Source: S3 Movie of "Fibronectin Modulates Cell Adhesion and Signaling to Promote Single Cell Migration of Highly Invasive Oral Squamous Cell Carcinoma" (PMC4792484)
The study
The authors plate two human oral squamous cell carcinoma lines, one less invasive with high E-cadherin (Cal27) and one highly invasive with low E-cadherin (SCC25), on different extracellular matrix components, and examine migration, adhesions and RhoGTPase signalling.

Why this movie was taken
It is part of the 2D migration comparison and shows the SCC25 line. Laminin stands for the basement membrane, fibronectin for the connective tissue met during invasion. Cells were plated for 1 h on coated glass-bottomed dishes. Top row: laminin (2 μg/ml); bottom row: fibronectin (2 μg/ml). Left column: transmitted-light time-lapse without fluorescence (labelled DIC; the methods say phase contrast, 10x objective). Right column: tracks of cell nuclei followed manually in ImageJ; the meaning of the grey shades is not stated. Images were taken every 10 min; the printed clock runs from 00:00 to 24:00 (hours). No scale bar.

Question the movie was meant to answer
How do these cells move over 24 h on each coating, in speed, direction and relation to neighbouring cells, and does this differ between coatings?

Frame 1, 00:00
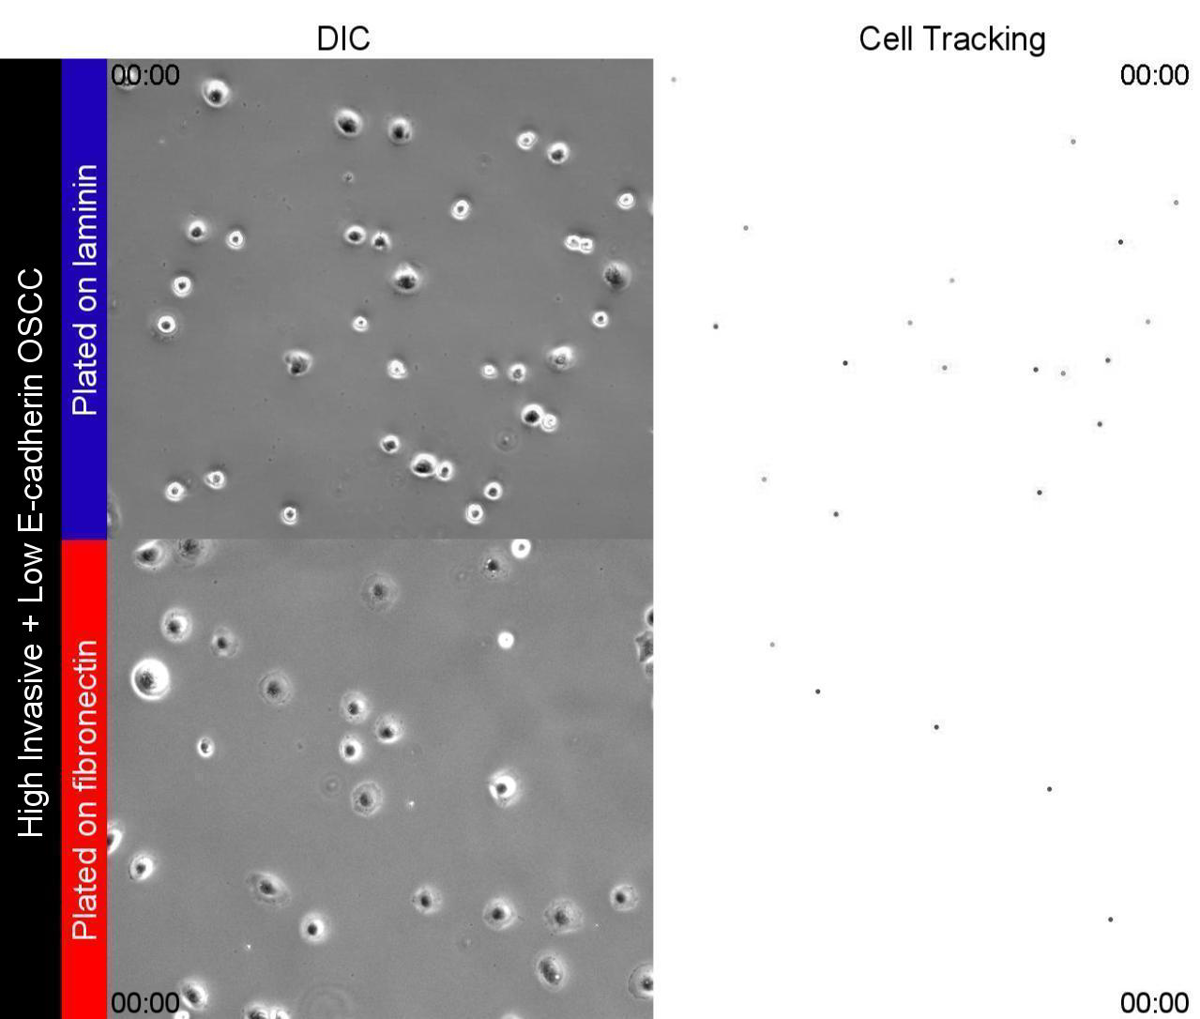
These SCC25 carcinoma cells have just begun converting from suspended spheres into crawling cells, and those on fibronectin are further along. An epithelial cell grips matrix through integrins: in other work, mainly α3β1 and α6β4 bind laminin, while α5β1 and αv integrins bind fibronectin. Bound integrins recruit adhesion proteins and signal to Rac, Cdc42 and Rho, which balance actin-driven protrusion at the edge against myosin contraction. Net travel requires a cell to break its symmetry into a front and a rear. With little E-cadherin, SCC25 cells should hold neighbours weakly, so the experiment asks whether the coating alone sets their speed, direction and tendency to stay together.

After about an hour of attachment, most cells on laminin are still compact and round, tall enough to be ringed by a bright phase halo. On fibronectin, many have already pushed out a thin skirt of lamella all around a dark central body, although a few remain round and bright. This probably reflects faster integrin engagement there, but one time point cannot exclude differences in plating. Few cells show a clear front on either coating. Most sit alone, with a few touching pairs that may be chance neighbours or recent divisions. The tracks are still only starting points, so migration cannot yet be judged.

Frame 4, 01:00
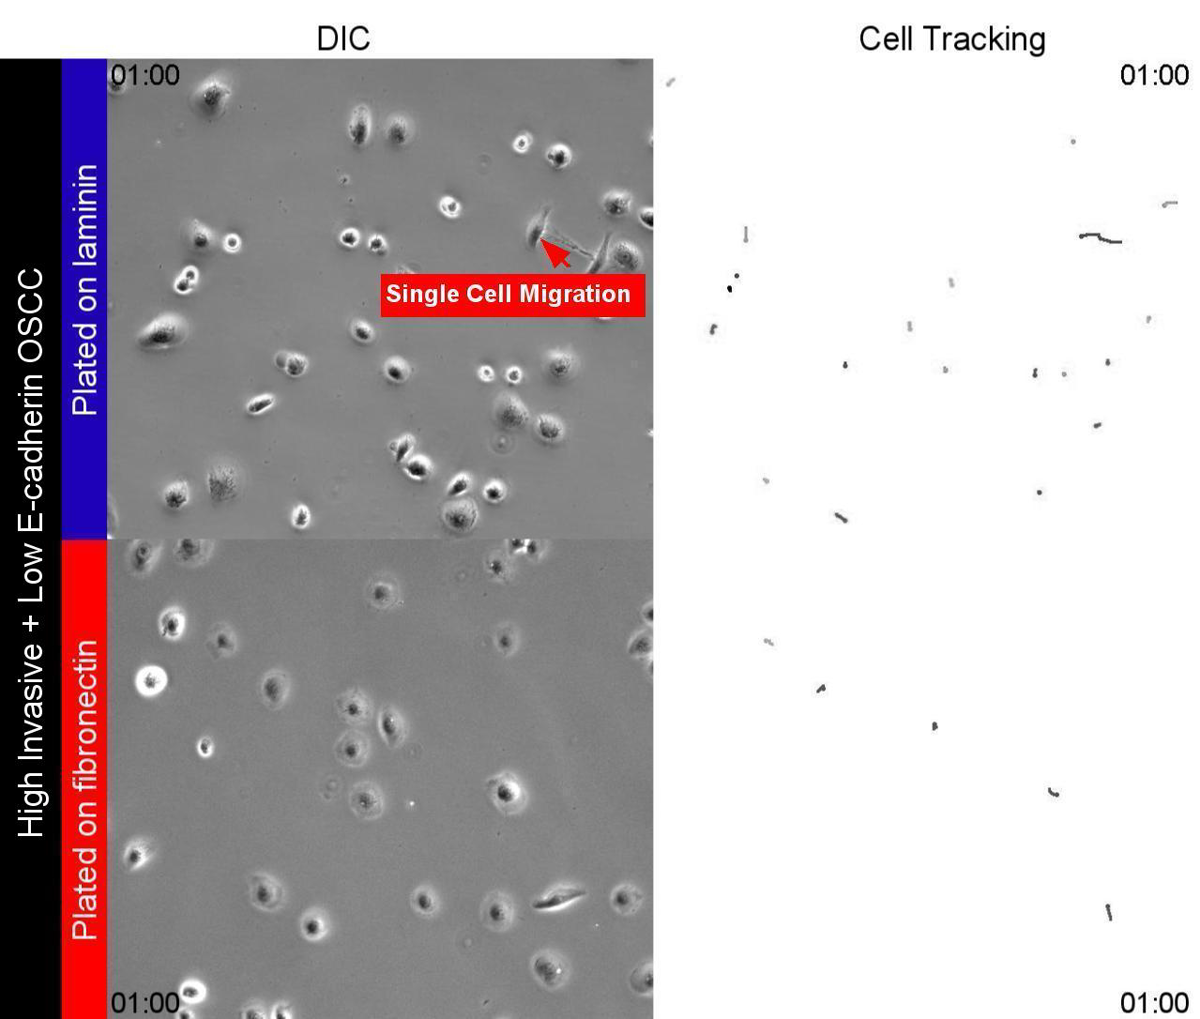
The cells on laminin are catching up in spreading, and a few have polarised and begun to travel. Many round cells there have flattened and lost their bright halo, though several remain compact, so the early lead on fibronectin was partly one of timing. The labelled pair on laminin touched at the start, then pulled steadily apart, each becoming elongated and leaving a thin strand between them. They may be daughters drawing out a cytokinetic bridge, although a retraction fibre would look similar. Their separation fits weak cell-cell adhesion, with Rac-driven protrusion probably pulling each one outward.

Division also continues during spreading: one round cell on each coating becomes a touching doublet by 00:40, and the fibronectin daughters are already losing their round shape.

On fibronectin most cells stay radially spread and nearly in place, and one stretches into a spindle. Apart from the labelled cell, tracks are short on both coatings, so one fast cell cannot yet establish a laminin advantage.

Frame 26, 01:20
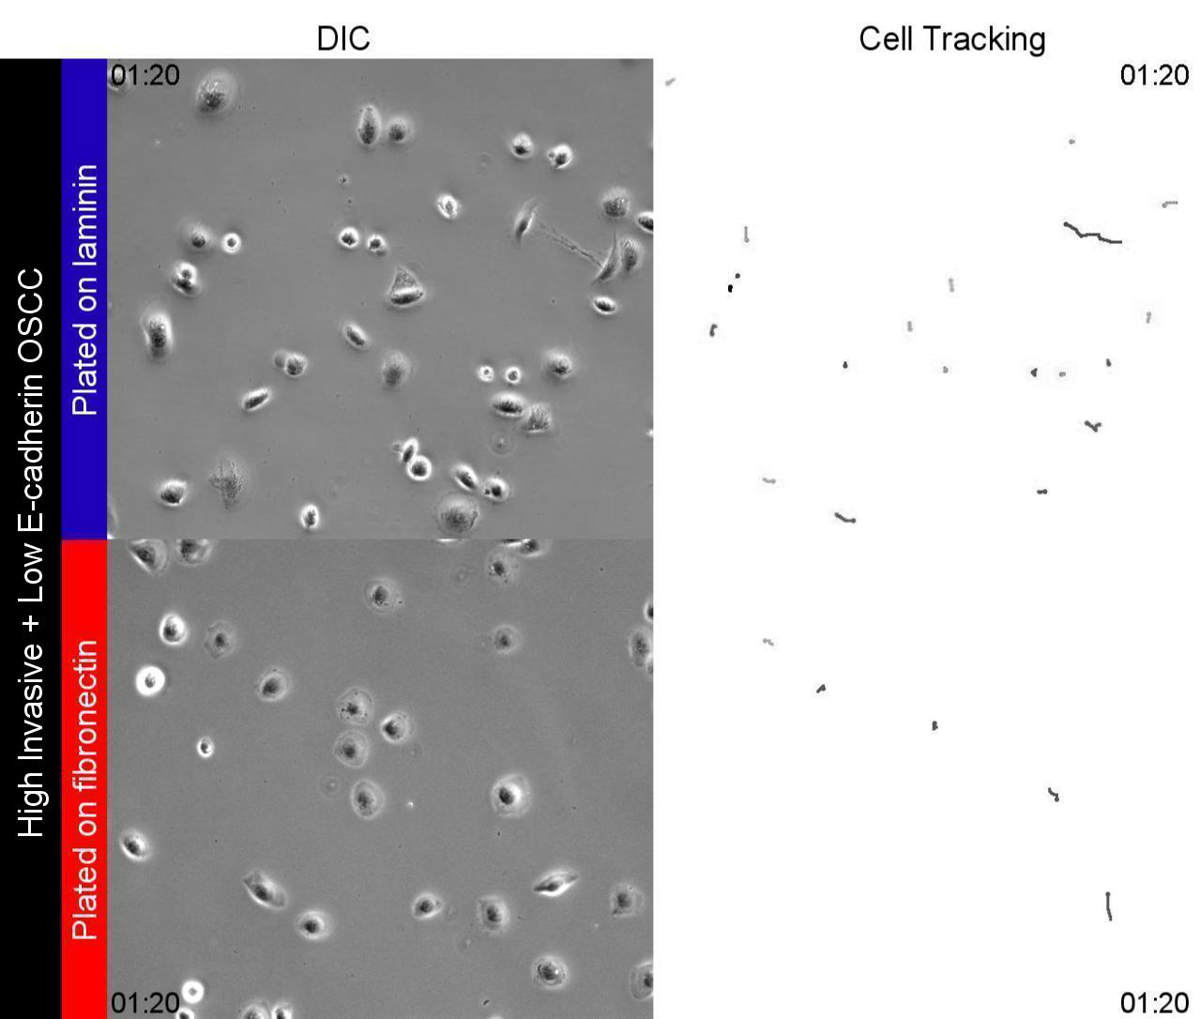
On laminin, more SCC25 cells are breaking symmetry, and the labelled pair shows how they travel. Both partners are crescents lying roughly crosswise to their path, so each advances on a broad front, unlike a spindle pulling along its length. Rac-driven actin assembly probably spreads along the convex edge while myosin pulls in the rear. The material between them now looks like several thin, beaded threads, which favours retraction fibres over a single cytokinetic bridge, though their origin remains unproven.

Elsewhere on laminin, one round cell flattens, another lengthens as it shifts, and a neighbouring pair moves into near contact, so weak E-cadherin does not prevent encounters.

On fibronectin, most cells keep a radial skirt, but one draws into a pointed shape. The earlier spindle shortens and shifts sideways, showing that movement has begun there too. The longest track is still the labelled laminin cell's; most others barely extend.

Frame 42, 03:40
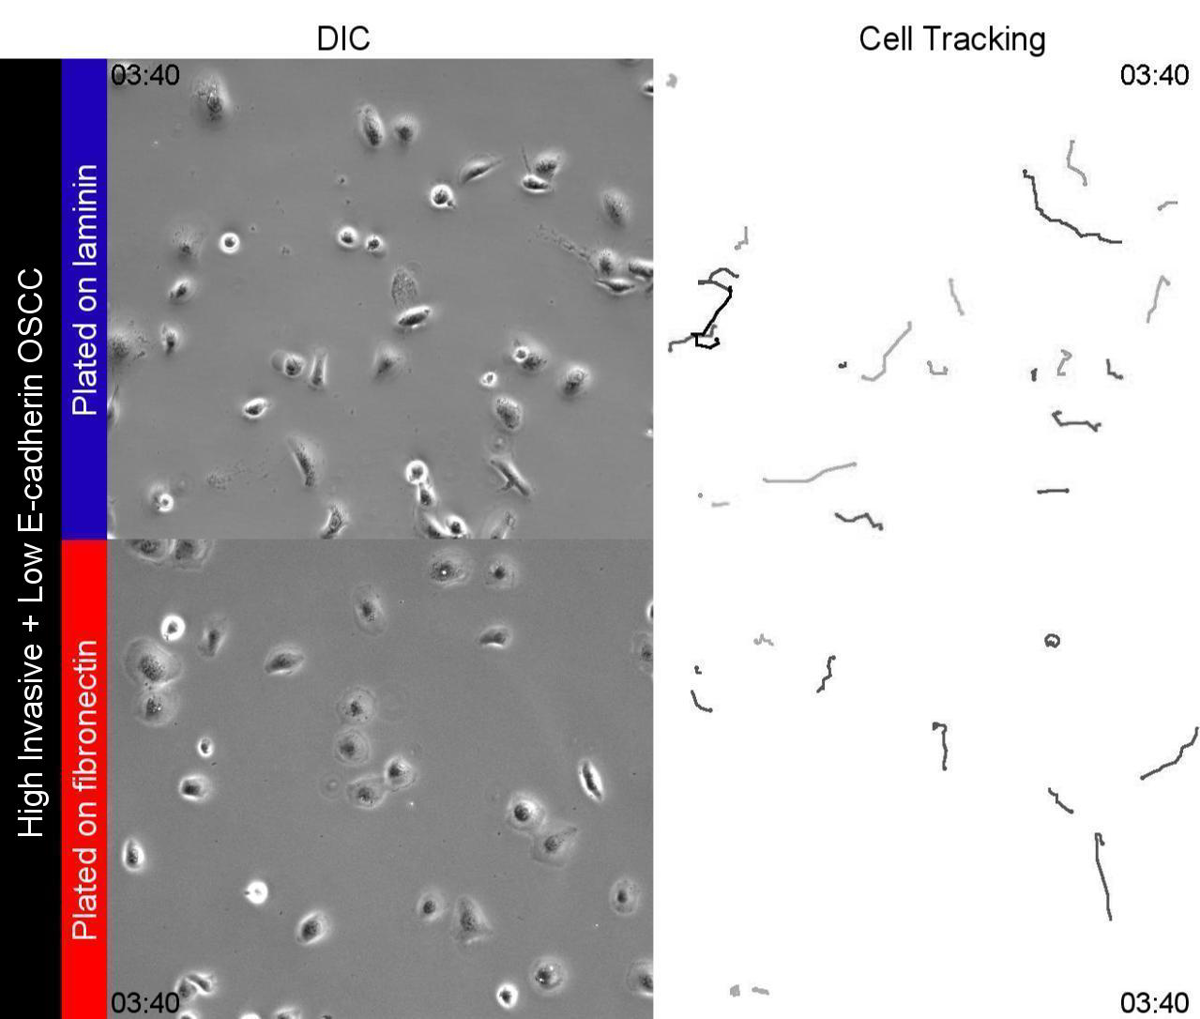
On laminin, several SCC25 cells are now sustained crawlers that leave pieces of themselves behind. The labelled cell turns from its first course and keeps moving, while the beaded threads between it and its former partner stay on the matrix. Two other broad cells leave speckled footprints where they had been spread, one crawling away from its patch and the other halting at its margin. This supports the earlier reading of retraction fibres over a single cytokinetic bridge. Strong rear adhesions probably outlast contraction, so membrane tears away. Some compact cells there hardly move.

On fibronectin, the labelled cell crosses open substrate alone as a crescent, so this broad-fronted crawling is not unique to laminin. The former spindle runs early, then stops against a spread neighbour, perhaps through contact inhibition. Radially spread cells hardly travel. An unusually large round cell splits into three bodies at 01:40, yet only two unequal daughters remain by 02:20, perhaps because a multipolar furrow partly regressed, though the third body could have detached. They respread very flat and stay adjacent. Another cell rounds up, probably for mitosis.

Longer tracks are more common on laminin, but fast cells occur on both coatings.

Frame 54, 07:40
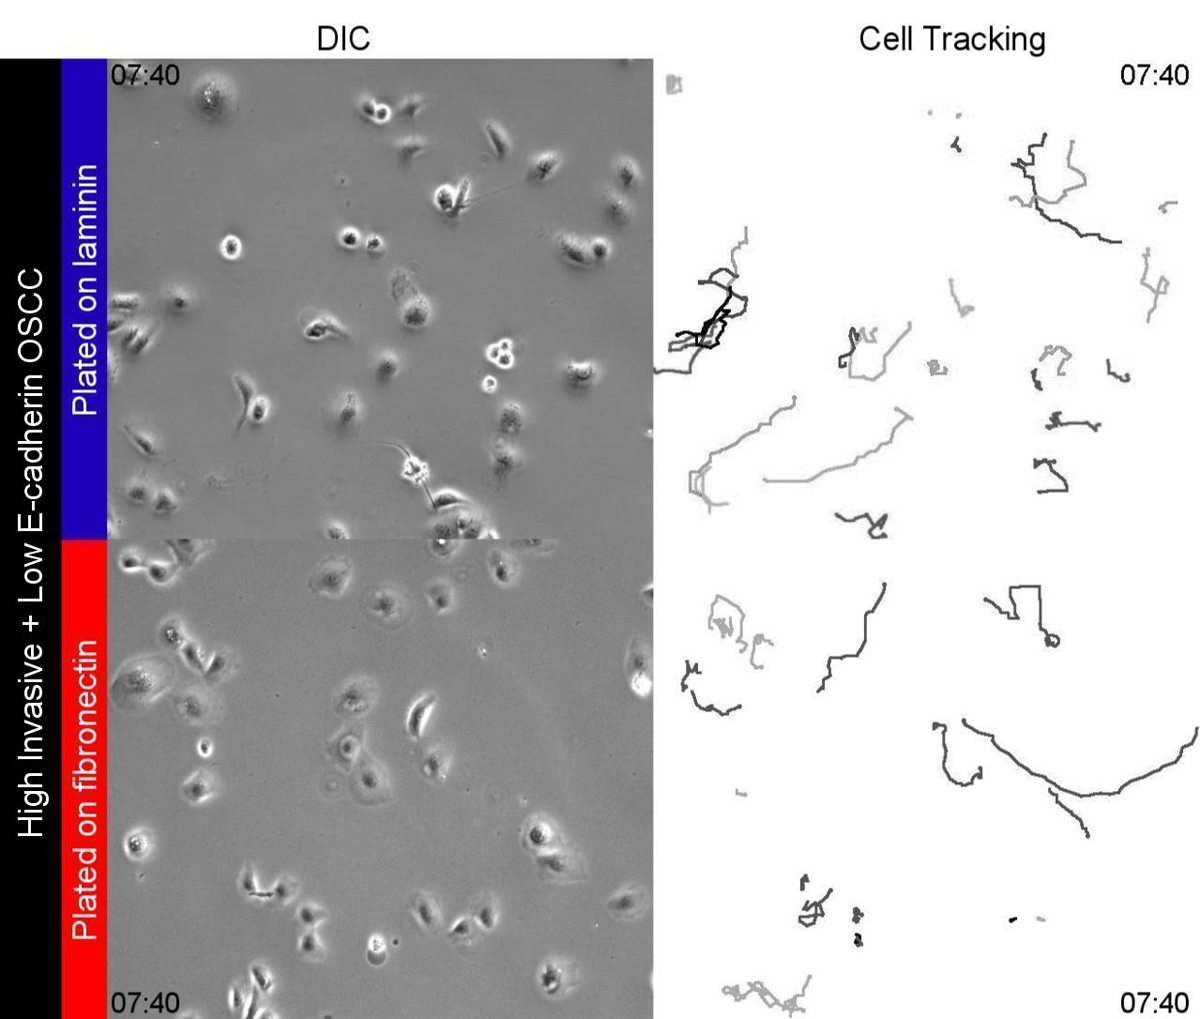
SCC25 cells on fibronectin now include the most persistent traveller, so the earlier laminin lead in track length no longer holds. The labelled crescent follows a smooth arc, broad side leading, and brushes past two spread cells without stopping, probably because steady Rac-driven protrusion keeps one edge dominant. Most radially spread cells there still travel little.

On laminin, one of the two footprint makers keeps moving away, while the other only shifts along the margin of its patch. Another cell runs diagonally until it meets a compact cell, then lies beside it. Other tracks fold back into tangles, showing motility without lasting direction.

Proliferation is adding neighbours. The rounded fibronectin cell suspected of mitosis divides by 04:00, and several others there follow, respreading within roughly an hour. Thus some close groups are siblings, not evidence of cohesion.

On laminin, a spread cell rounds up and becomes three bodies by 07:40. It has carried a small, unspread round cell on its surface since about 03:00, so two daughters plus this passenger explain the trio better than multipolar division. Another cell, round for hours, blebs from 06:40 and throws out two long threads without moving, probably dying, perhaps after mitotic arrest.

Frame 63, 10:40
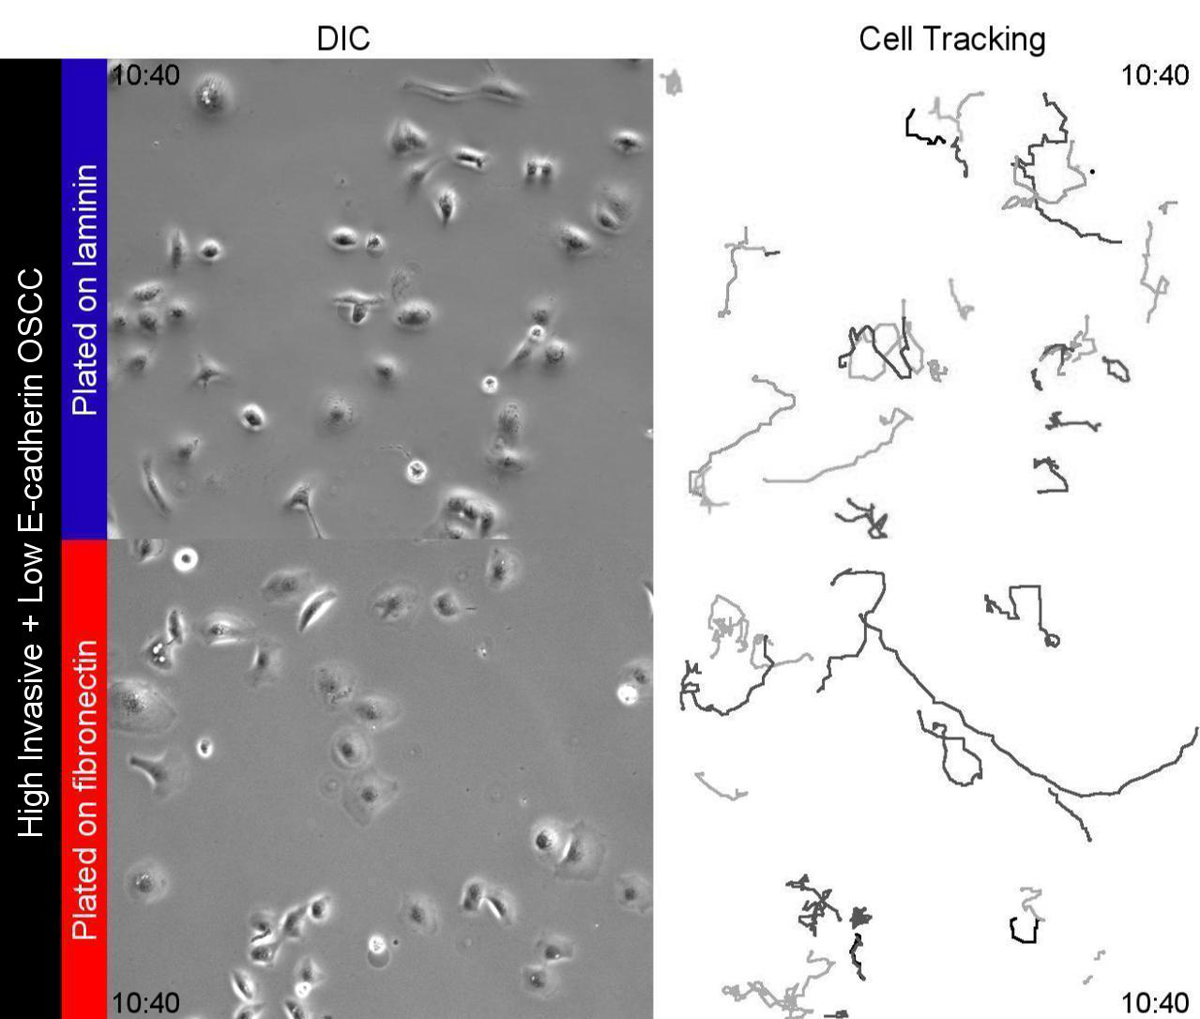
SCC25 cells on fibronectin can keep crawling after meeting a neighbour, consistent with weak cohesion. The persistent crescent runs alongside a spread cell from 08:20, its third such encounter, stays in contact for more than an hour, then pulls clear by 10:00 with its broad front intact, so contact inhibition need not stop these cells. Contact can also last: the former spindle still rests against the spread neighbour it met about seven hours earlier, although its track has been dropped. Another fibronectin cell loops back and ends among spread neighbours.

On laminin, many cells still turn within small areas. One footprint maker remains beside its patch; the other has stopped and respread radially, well away from its own. Some tracks there disappear near the field edge, probably because those cells left, so the remaining traces understate travel. Several spread cells at another edge draw together into a packed group.

Division continues on both coatings. One pair on fibronectin respreads within roughly an hour and a half, while daughters on laminin are separating. The three-bodied laminin cell resolves into two spreading daughters with the small round passenger still bright between them, as expected of an ordinary two-way division. The blebbing cell collapses into a stationary sphere, leaving its threads behind, which strengthens the case for death.

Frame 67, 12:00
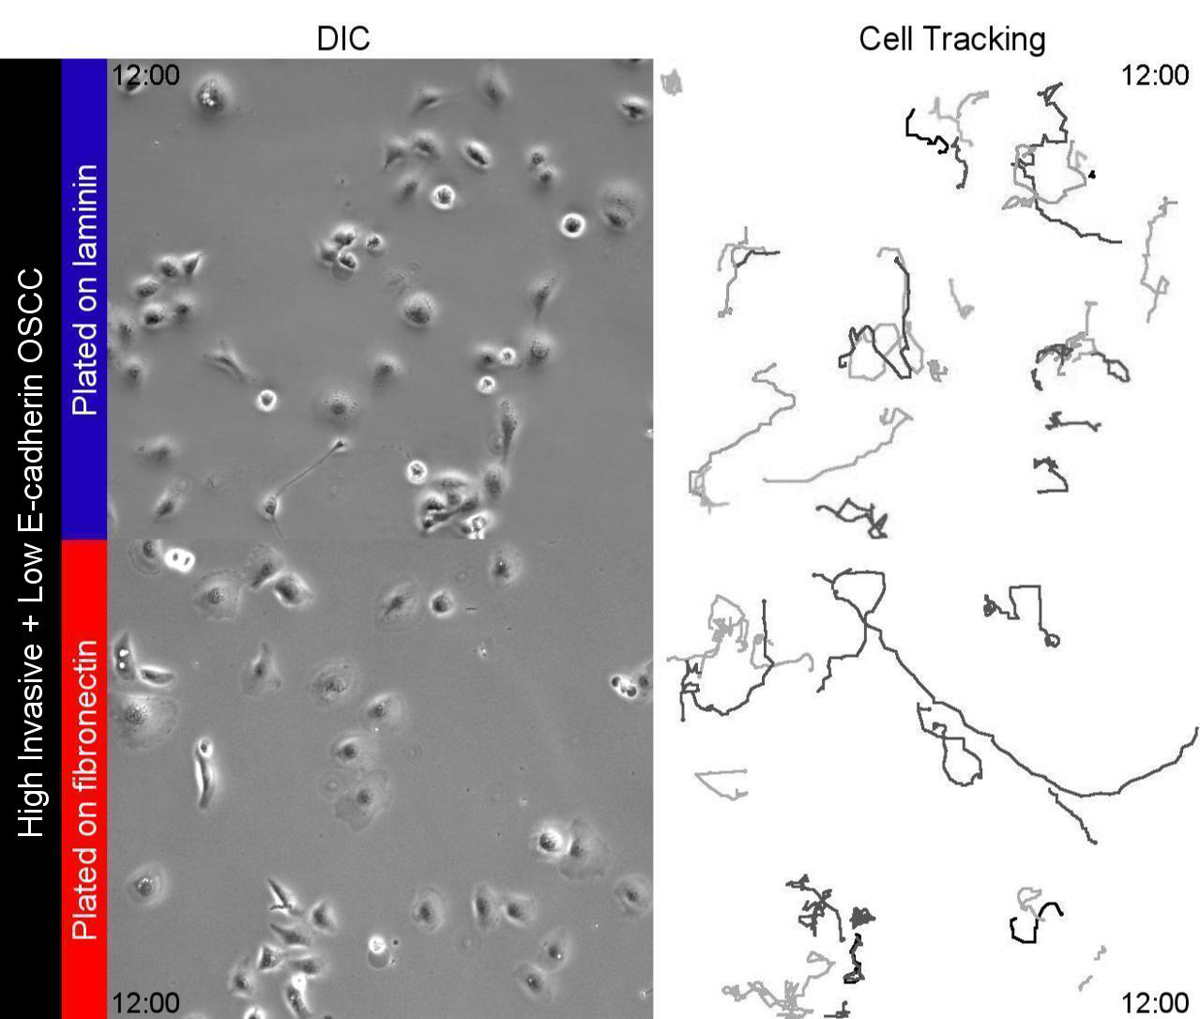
SCC25 cells now show both group advance and protrusion without travel. On laminin, several packed cells at the field edge push their shared front inward by most of a cell width while staying in contact. A forked cell nearby pushes a thin process away from its body, which ends at a small flattened tip about an hour later. Its body, probably with the nucleus, stays behind and keeps its opposite tail. The tip probably grips and advances while myosin fails to release the rear.

Encounters also redirect cells. One fibronectin cell doubles back, crosses open substrate and stretches beside a small round neighbour. The persistent crescent at last stalls: from 11:00 it squeezes lengthwise against a spread cell, then broadens by 12:00 with the pair still touching, so contact can halt and reshape a front that slid past earlier neighbours.

On laminin, migrating cells meet a round neighbour that divides by 11:40, building another cluster from both arrivals and daughters. A round fibronectin cell becomes a doublet at about the same time. The blebbed laminin sphere remains stationary, further supporting death. The typical tracked step so far is the same on both coatings, so neither has a clear lead in travel.

